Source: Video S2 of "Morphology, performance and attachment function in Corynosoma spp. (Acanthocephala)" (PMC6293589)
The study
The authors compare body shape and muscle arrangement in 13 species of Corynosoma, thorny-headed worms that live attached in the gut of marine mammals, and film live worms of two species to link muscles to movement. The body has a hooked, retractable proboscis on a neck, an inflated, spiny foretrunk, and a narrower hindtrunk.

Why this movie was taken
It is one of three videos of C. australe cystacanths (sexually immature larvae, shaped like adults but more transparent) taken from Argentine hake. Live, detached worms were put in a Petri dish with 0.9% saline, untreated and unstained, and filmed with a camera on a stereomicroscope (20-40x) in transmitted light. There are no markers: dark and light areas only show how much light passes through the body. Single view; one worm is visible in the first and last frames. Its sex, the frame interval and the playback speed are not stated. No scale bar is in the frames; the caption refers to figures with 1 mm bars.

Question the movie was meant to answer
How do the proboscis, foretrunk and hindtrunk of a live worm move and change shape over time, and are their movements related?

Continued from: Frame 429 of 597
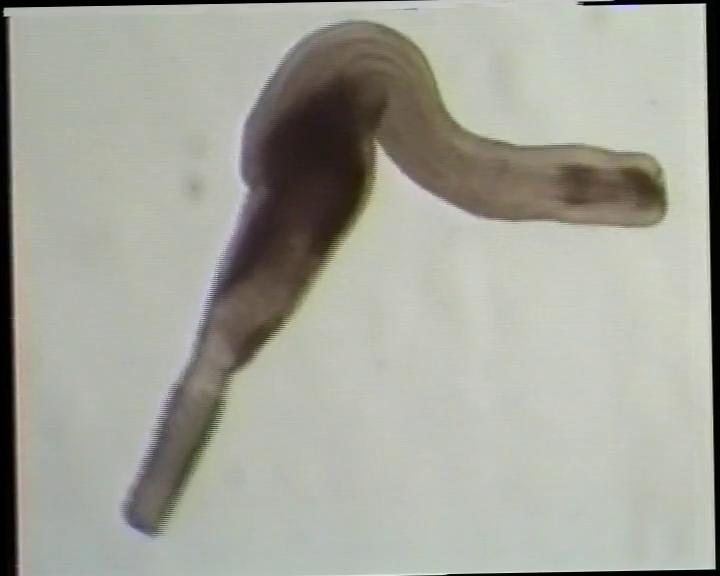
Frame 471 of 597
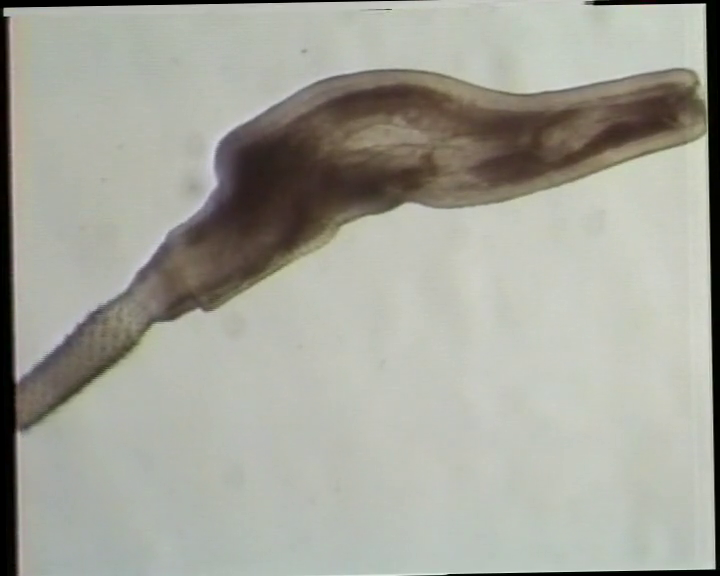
The worm uncurls, and tissue packed in its foretrunk spreads back along the hindtrunk while the proboscis stays out. The dark bands extend tailward mostly between frames 436 and 450, leaving pale gaps between them and replacing the two compact patches near the tail. The bend keeps opening afterward, so redistribution begins before straightening is complete. Relaxing ventral longitudinal muscles, perhaps helped by dorsal ones, could open the arch and let fluid and organs move rearward. This repeats the change seen by frame 185 and supports a shared fluid space, although a roll may expose some bands.

The proboscis shows regular hooks and no dark inverted core until its tip leaves view, so its retractors probably remain slack.

Behind the proboscis, a short pale neck now stands out from a stepped wall edge, with fine stippling along the ventral wall behind it. The stippling is probably trunk spines, which in adult *C. australe* cover the front of the disc and extend along the ventral side [PMC5628790]. This strengthens the reading of the long cone as mostly unfolded anterior foretrunk.

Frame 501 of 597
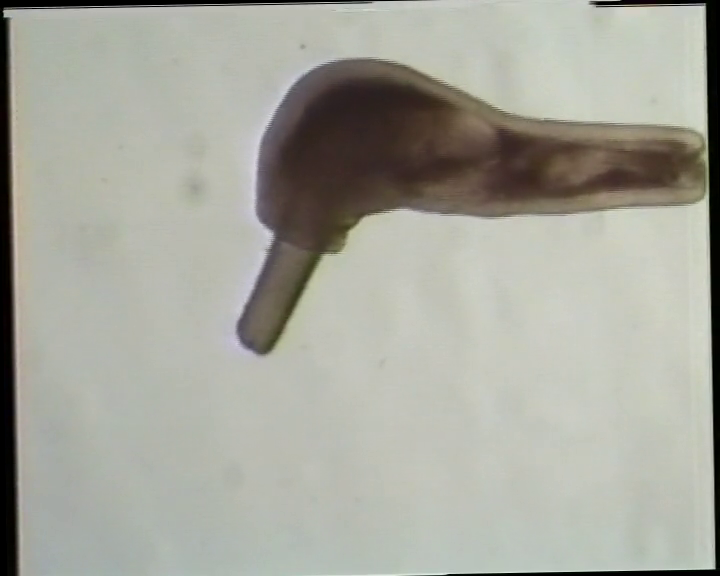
The worm draws its front end in for a third time, again leading with the foretrunk front and neck while the proboscis stays largely everted. From about frame 481 the stepped wall behind the neck crumples into folds, and by frame 496 the pale neck is hidden. Neck retractors are probably pulling the unit inward. Because spiny-looking wall folds up before the neck disappears, the front of the foretrunk telescopes too.

As this happens, the proboscis swings tailward until about frame 493, then starts forward again, and the foretrunk swells into a tall dome. Dark tissue fills its pale space, mostly between frames 486 and 501, again consistent with displaced fluid and organs. The hindtrunk tilts without clear shortening.

As in the earlier cycles, the exposed proboscis also loses roughly a third of its length, here by frame 501, before any distinct dark core appears. Its base is therefore probably sinking with the neck, although tilt may contribute.

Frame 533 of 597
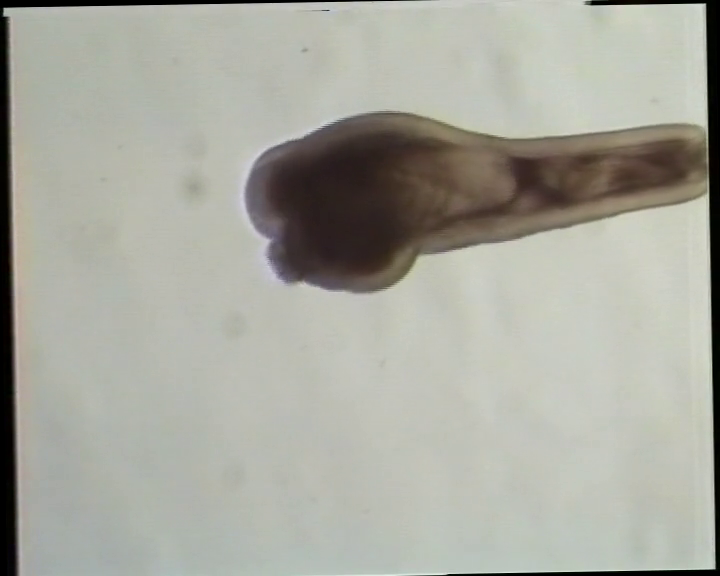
The worm withdraws its proboscis for a third time, and now the foretrunk flares while the proboscis shortens instead of mostly beforehand. The exposed shaft shrinks fairly steadily from frame 501, and by frame 533 only a dark, roughened stub remains between the foretrunk's rims. A dark core is clear at the tip by frame 522 and fills much of what is left by frame 528, so the proboscis retractors are probably pulling the tip inside. Without that core, the earlier shortening could still be mainly sinking of the base.

From about frame 517, the ventral rear rim swells into a lobe as the dorsal dome lowers, then the front rim juts forward, tilting the disc to face ahead. Dark tissue packs into the disc, opening a pale space behind it crossed by fine oblique strands. These may be neck or receptacle retractors running back to the trunk wall. The hindtrunk tilts without clear shortening. The shared elements recur, but their timing is flexible.

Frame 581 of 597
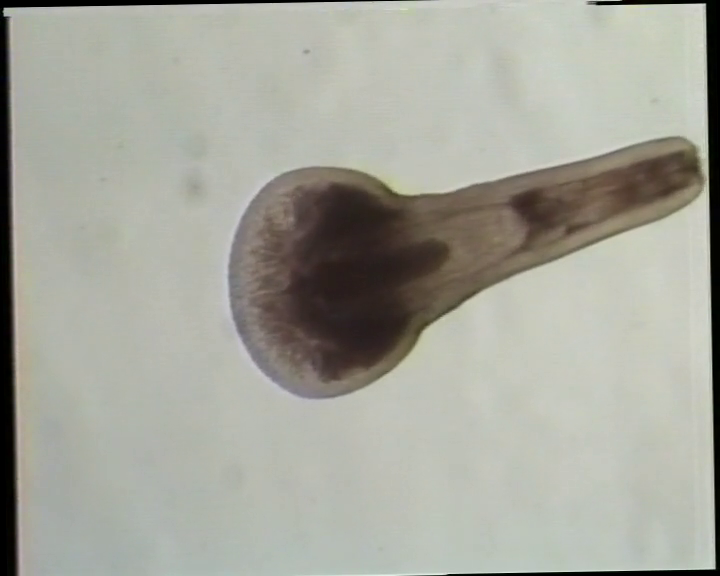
The worm finishes withdrawing its front end for a third time, then rounds its closed foretrunk into a broad dome. The proboscis stub is gone by frame 541, and by frame 549 the notch between the rims has filled into an oblique face. That face then bulges forward, while the rear rim tightens into a distinct shoulder by frame 581, giving a mushroom shape. The hindtrunk does not clearly shorten, so trunk-wall muscles in the foretrunk probably do much of the reshaping, although a roll may exaggerate the final symmetry.

Inside, the dark mass separates by frame 557 into a blunt central tongue and flanking lobes. The tongue is probably the receptacle holding the inverted proboscis; the lobes may be lemnisci, fluid-filled sacs from the neck, with neck retractors around them. A pale zone again opens beneath the front wall, crossed by fine strands that may be muscle. The rounded, closed state recurs, but no eversion has begun.

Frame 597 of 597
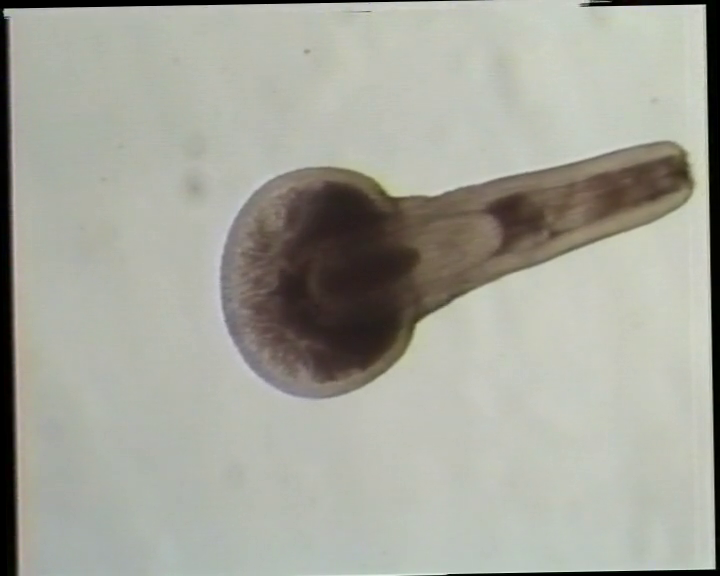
The worm stays closed, but its internal organs slide forward while the foretrunk keeps its dome. Allowing for a small drift of the whole body, the central tongue, probably the receptacle, draws partway back into the foretrunk, and the dark organs in the hindtrunk advance slightly toward it. Since the hindtrunk does not clearly shorten, a mild trunk-wall squeeze or slackening neck and receptacle retractors could let them move. A pale curved line also appears around the front of the tongue from about frame 592, perhaps the folded neck or the receptacle's edge; a slight roll could expose it and foreshorten the tongue.

A similar tongue shortened, and hindtrunk tissue moved forward, before the second re-emergence, so this may be preparation for a third, but the movie ends first. Across its cycles, the worm repeatedly links front-end withdrawal with foretrunk swelling and rounding, yet varies their timing, while the hindtrunk mainly bends and tilts. This suggests coordination through fluid and muscle rather than rigid coupling.

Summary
The worm's front end appears to work as a hydraulic system opposed by retractor muscles. Receptacle muscle probably drives fluid in to roll the proboscis out, separate retractors pull in the proboscis and neck, and trunk-wall muscle reshapes a shared fluid space.

The movie shows three withdrawals and two re-emergences; times are frames, because the interval is unknown. Each withdrawal began with the neck sinking while the proboscis stayed largely everted (by about 23, 261 and 496). In every cycle the exposed proboscis then lost about a third of its length before a dark core showed, probably because its base sank. The foretrunk swelled and flared into a disc, the proboscis inverted (hidden by about 96, 310 and 541), and the closed foretrunk became a rounded bulb.

Both re-emergences put out a cone first (about 135–147 and 386–400), then the proboscis (about 149–157 and 403–416). The cone was probably mostly unfolded anterior foretrunk with a short neck at its tip. Dark tissue moved forward into it, most clearly in the second, and the foretrunk later straightened (by 185 and 471). The movie ends with the front end withdrawn.

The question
Partly answered. The proboscis shortens from its tip, darkening inside as it inverts (73–84, 290–299, 520–528), and clears as it everts (150–157, 403–416). The foretrunk changes most, from disc to bulb to arch (67, 315, 429, 597). The hindtrunk mainly bends and tilts, with only slight lengthening or doubtful shortening (147, 361).

The movements are related but not rigidly coupled. Neck retraction accompanies foretrunk swelling (248–261, 486–501), and cone emergence accompanies emptying of the rear foretrunk (380–419). Yet the proboscis stays out while the foretrunk relaxes (157–185), and flaring can precede or overlap inversion (274–299, 501–533). One detached worm, seen in one view and sometimes rolling, cannot identify the active muscles or prove cause.

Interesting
1. The neck sinks while the proboscis remains everted. In a host, this could pull gut tissue against the spiny disc before the hooks release. The order is fairly certain (three cycles); its function is a guess. Filming worms on soft gel or excised gut with a force sensor would test it.

2. Eversion took about 8 to 14 frames, whereas inversion took about 20 to 24 in each cycle. Fast eversion could help hooks penetrate, while slower withdrawal could reflect retractor mechanics. I am fairly confident of the difference within this worm (two eversions, three inversions), but not of its cause. High-speed filming of several worms, with receptacle pressure recorded, would test this.

3. Dark tissue moves between foretrunk and hindtrunk, including before the second emergence (380–390), while the hindtrunk barely shortens. The hindtrunk may act as a fluid reservoir or stiff support. Redistribution is likely but its role is uncertain, because rolling can mimic it. Two-view imaging of tracer beads in the body cavity, combined with gentle hindtrunk restraint, would test this.

